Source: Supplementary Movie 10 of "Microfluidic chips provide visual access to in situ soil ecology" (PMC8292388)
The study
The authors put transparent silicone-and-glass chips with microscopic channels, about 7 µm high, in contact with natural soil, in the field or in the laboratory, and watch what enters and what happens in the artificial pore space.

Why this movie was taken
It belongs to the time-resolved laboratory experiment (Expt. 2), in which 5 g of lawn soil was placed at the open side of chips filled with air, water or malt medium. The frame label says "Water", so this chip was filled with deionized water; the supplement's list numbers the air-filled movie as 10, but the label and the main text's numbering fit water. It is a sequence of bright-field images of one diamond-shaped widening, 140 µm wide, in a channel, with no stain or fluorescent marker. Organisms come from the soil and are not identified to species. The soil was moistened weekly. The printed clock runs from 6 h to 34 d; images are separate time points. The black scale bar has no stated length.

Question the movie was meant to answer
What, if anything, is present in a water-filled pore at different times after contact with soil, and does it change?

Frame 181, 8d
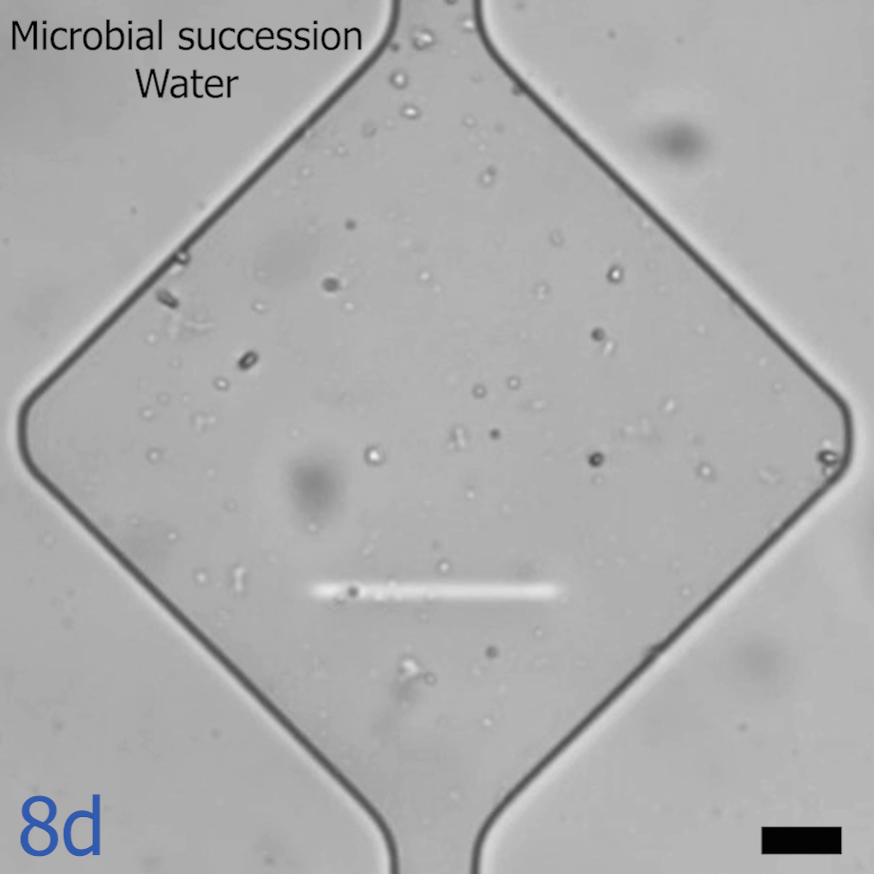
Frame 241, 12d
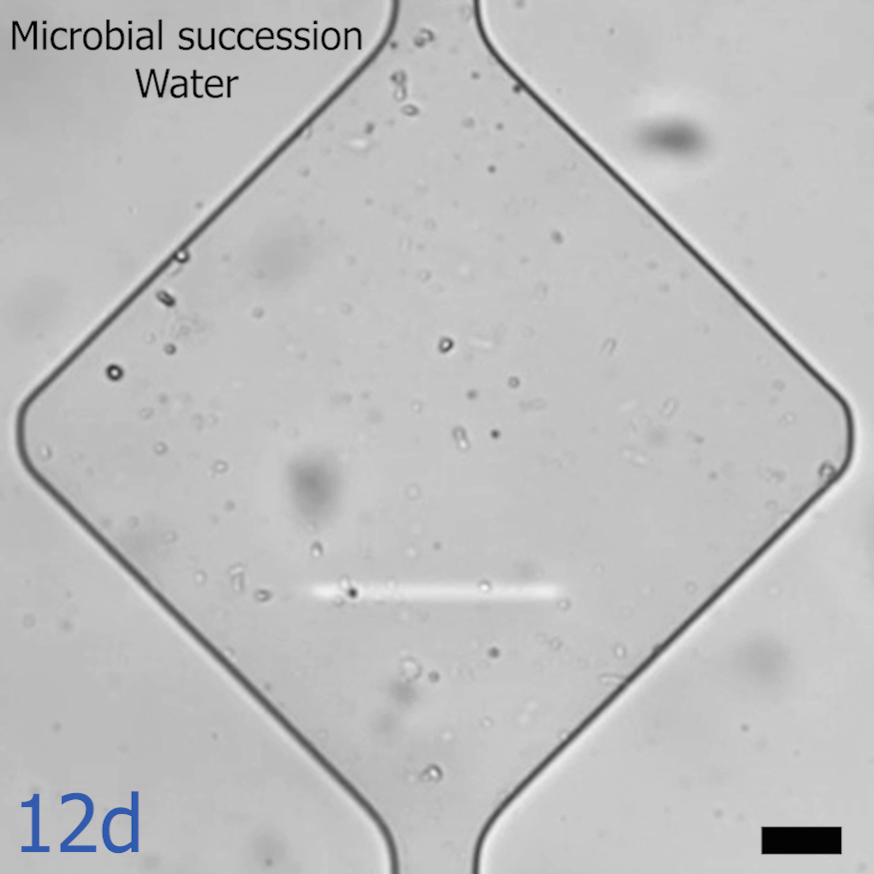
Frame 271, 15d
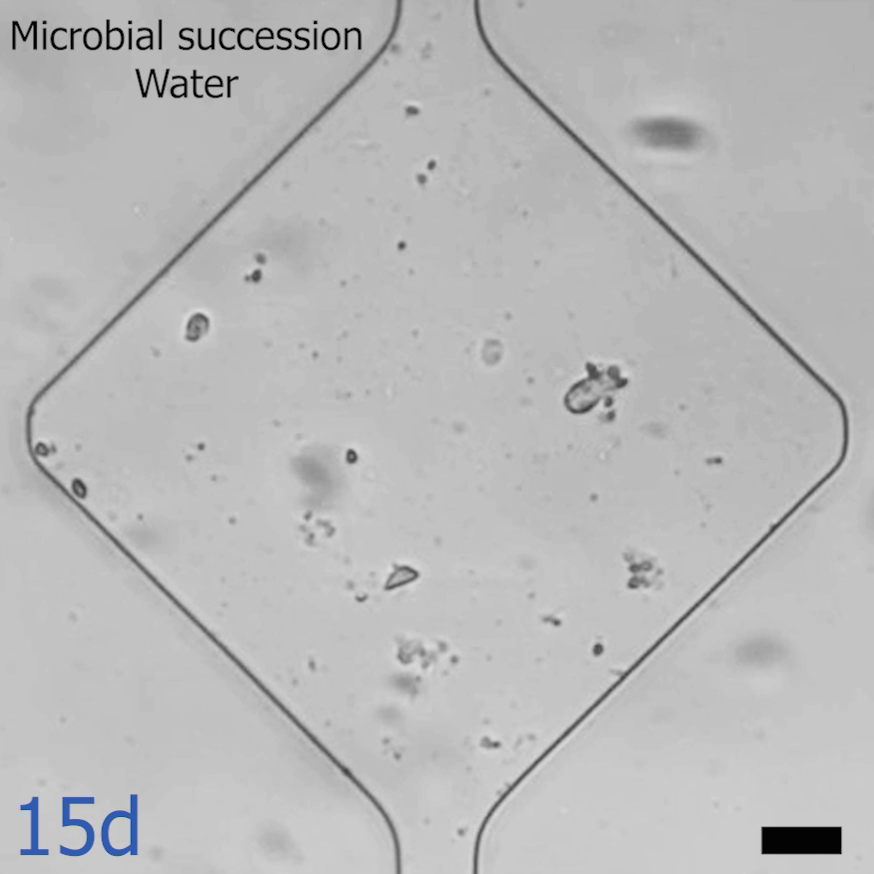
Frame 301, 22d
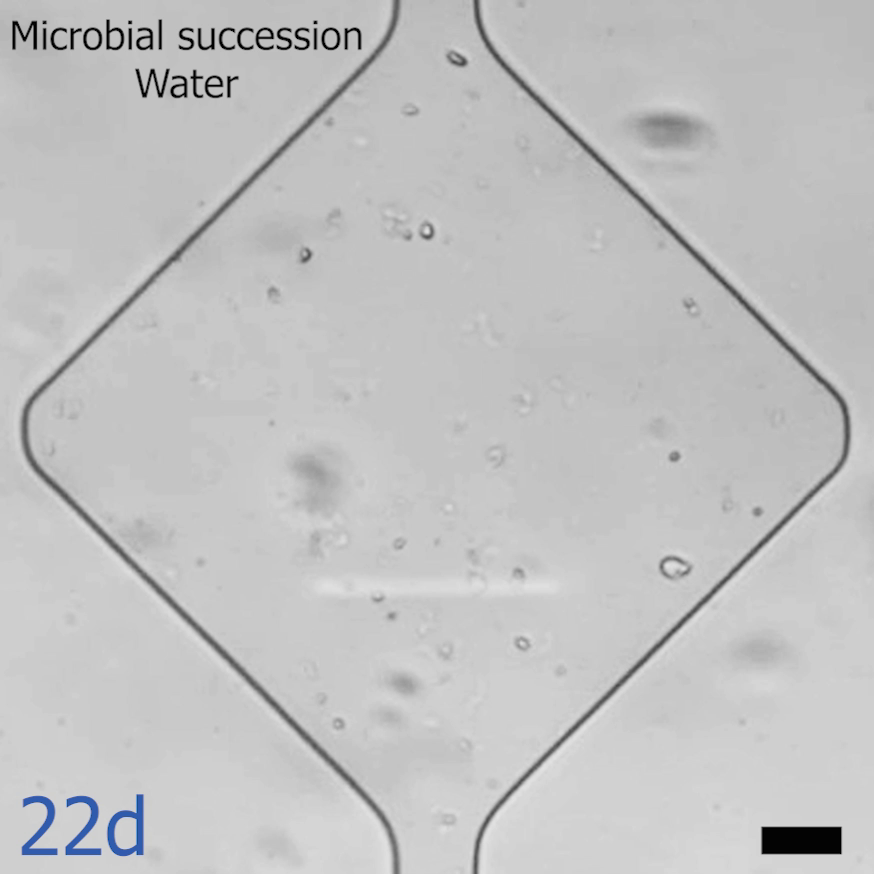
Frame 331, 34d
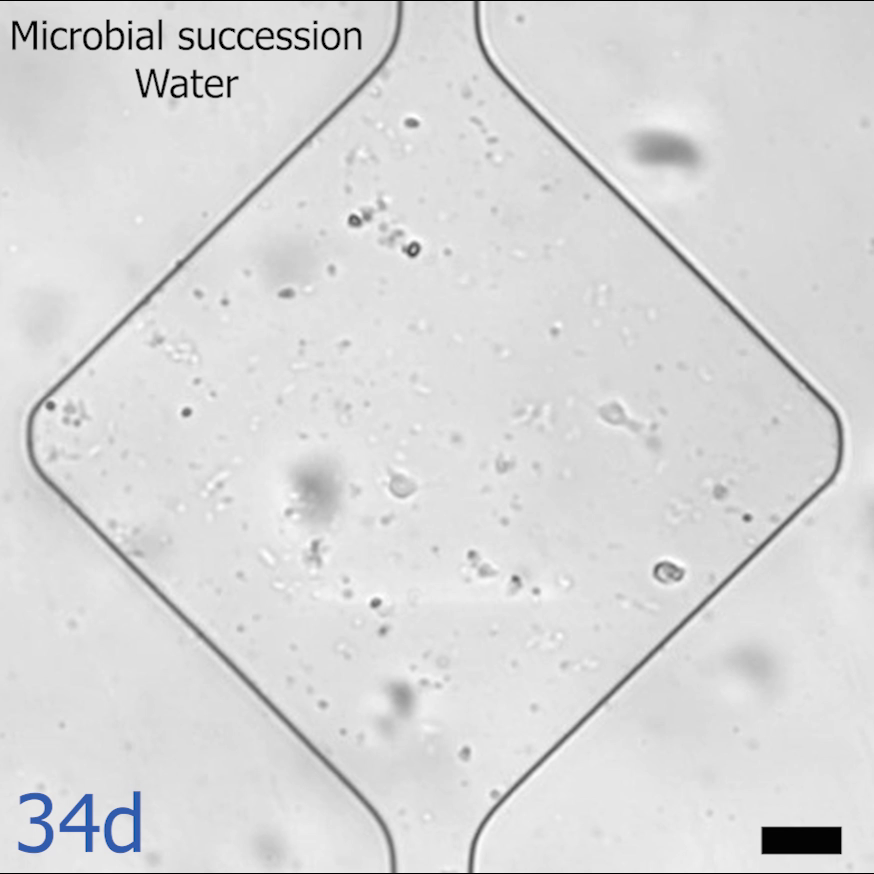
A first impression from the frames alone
Pale rods in loose side-by-side patches appear only after more than three weeks. Seen: at 34 d pale rods about 2–3.5 µm long lie in patches, and several faint 22 d clumps occupy the same places. Patches like these were not seen in the equally sharp 2 d view. Inference: an attached bacterial population may establish slowly on soil-derived solutes, possibly only once flushing weakened or the surfaces were conditioned by organic matter. Settlement of cells grown elsewhere would look the same.

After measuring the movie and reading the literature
Patchy rod-shaped bacteria in a month-old water pore
In one water-filled artificial soil pore, small rods lie in loose groups at 34 days, probably ordinary soil bacteria that the authors also point out, but their paleness depends on focus and the images cannot show that they appeared only after three weeks or that they grew there.

First, what cannot be tested. The file is one pore in one chip, seen in twelve stills; the other water replicate was excluded by the authors. There is no stain, motion, fixed focus or sterile control, so growth, attachment and identity stay inferred.

What is seen. At 34 days, small rods about 2.5 by 1 micrometre (18 measured) lie in about 16 loose groups or pairs, marked by eye. They are almost absent outside the pore. The authors mark the left-corner group of this still as bacteria, and I think that is probably right.

What fails is the timing. Pale pairs are already visible at 5 to 12 days. A fixed detector finds 12 pale rod-like bodies at 22 and at 34 days, fewer from 21 h to 15 d, but 13 at 6 h; it undercounts the malt patches and fires on droplets, so it proves little. Clustering of pale bodies exceeds chance from 2 to 22 days and only touches the limit at 34.

The 2-day still is not a fair negative for pale bodies. Of 87 pale bodies at 28 h, 62 are dark in the same spots at 2 days, against 8.5 by chance, and none is pale. Focus has reversed the contrast. The malt chip also shows one patch dark at 24 h and pale at 28 h. Compression further erased faint background at 22 days.

The 22-day clumps do not predict the 34-day patches: 3 of 16 within 20 pixels against 1.1 by chance, and only 1 of 41 pale bodies at 34 days was pale at 22 days, although fixed dark debris was matched above chance. The left corner may be a real exception.

Against my reading: four of five 34-day patches pasted into earlier stills were recovered, and moderate blur did not hide them. A true late rise in rod groups is therefore still plausible, though the paste test omits contrast reversal and video compression.

The malt chip shows such side-by-side rods by 28 h, and in 1 of 3 other movies opened. That bacteria colonise water chips, with fewer cells than malt, is in the paper. Clustering of natural aquatic bacteria on fresh surfaces is published (PMC3196551).

Verdict: rod groups at 34 days confirmed in one still; 'only after three weeks' and 'same places' not confirmed; slow establishment cannot be separated from arrival or focus. Interest is low.

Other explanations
Accounts 1-3 of timing may act together.
1. Slow growth of an attached population on soil solutes (first reader), about 0.25 as main cause. For: side-by-side order as in malt; more pale rod-like bodies at 22 and 34 d than at 21 h-15 d. Against: 1 of 41 pale bodies at 34 d was pale at 22 d; patch positions no better than chance; 12-day gap.
2. Arrival, settlement or rearrangement of cells between visits, about 0.3. For: contents are exchanged (12 v 34 d texture r 0.08, rank 52 of 441); no carry-over of pale bodies 22 to 34 d. Against: side-by-side order is more typical of division in place (inference).
3. Focus, compression and sampling, about 0.35 as main cause. For: contrast reversal; pale pairs at 5-12 d. Against: paste recovery.
4. Mineral or organic debris as the pale rods, about 0.15. For: much debris in the pore. Against: regular width near 1 um; authors' arrow.

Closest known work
Nearest: PMC8292388 (source; opened at passages): same still with bacteria marked; what is left is only the grouping and its possible lateness. PMC3196551 (opened at passages): cells of a natural streamwater community cluster early on initially sterile surfaces, through interactions as well as growth; long lag at low resources noted. Differs: streams, counted cells. PMC12676721 (opened at passages): water-filled soil chips with fungal necromass, bacteria counted at day 20; no patch time course. Only seen as abstracts: PMC5856753, PMC12624013, PMC11234899. Nothing established is left as new.

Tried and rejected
Automatic pale-rod count: 12 at 22 d, 12 at 34 d, 13 at 6 h; undercounts malt patches and fires on droplets. Clustering: not highest at 34 d. Patch and body persistence 22 to 34 d: not above chance. Averaging frames in a hold: frames are copies. Blur and JPEG to make 34 d patches vanish: persisted to sigma 2 px, fell from 64 to 33 pale bodies at sigma 3; JPEG alone raised the count, so simple blur is not the whole account. Wall width as focus match: equal at 2 and 34 d yet contrast differs.

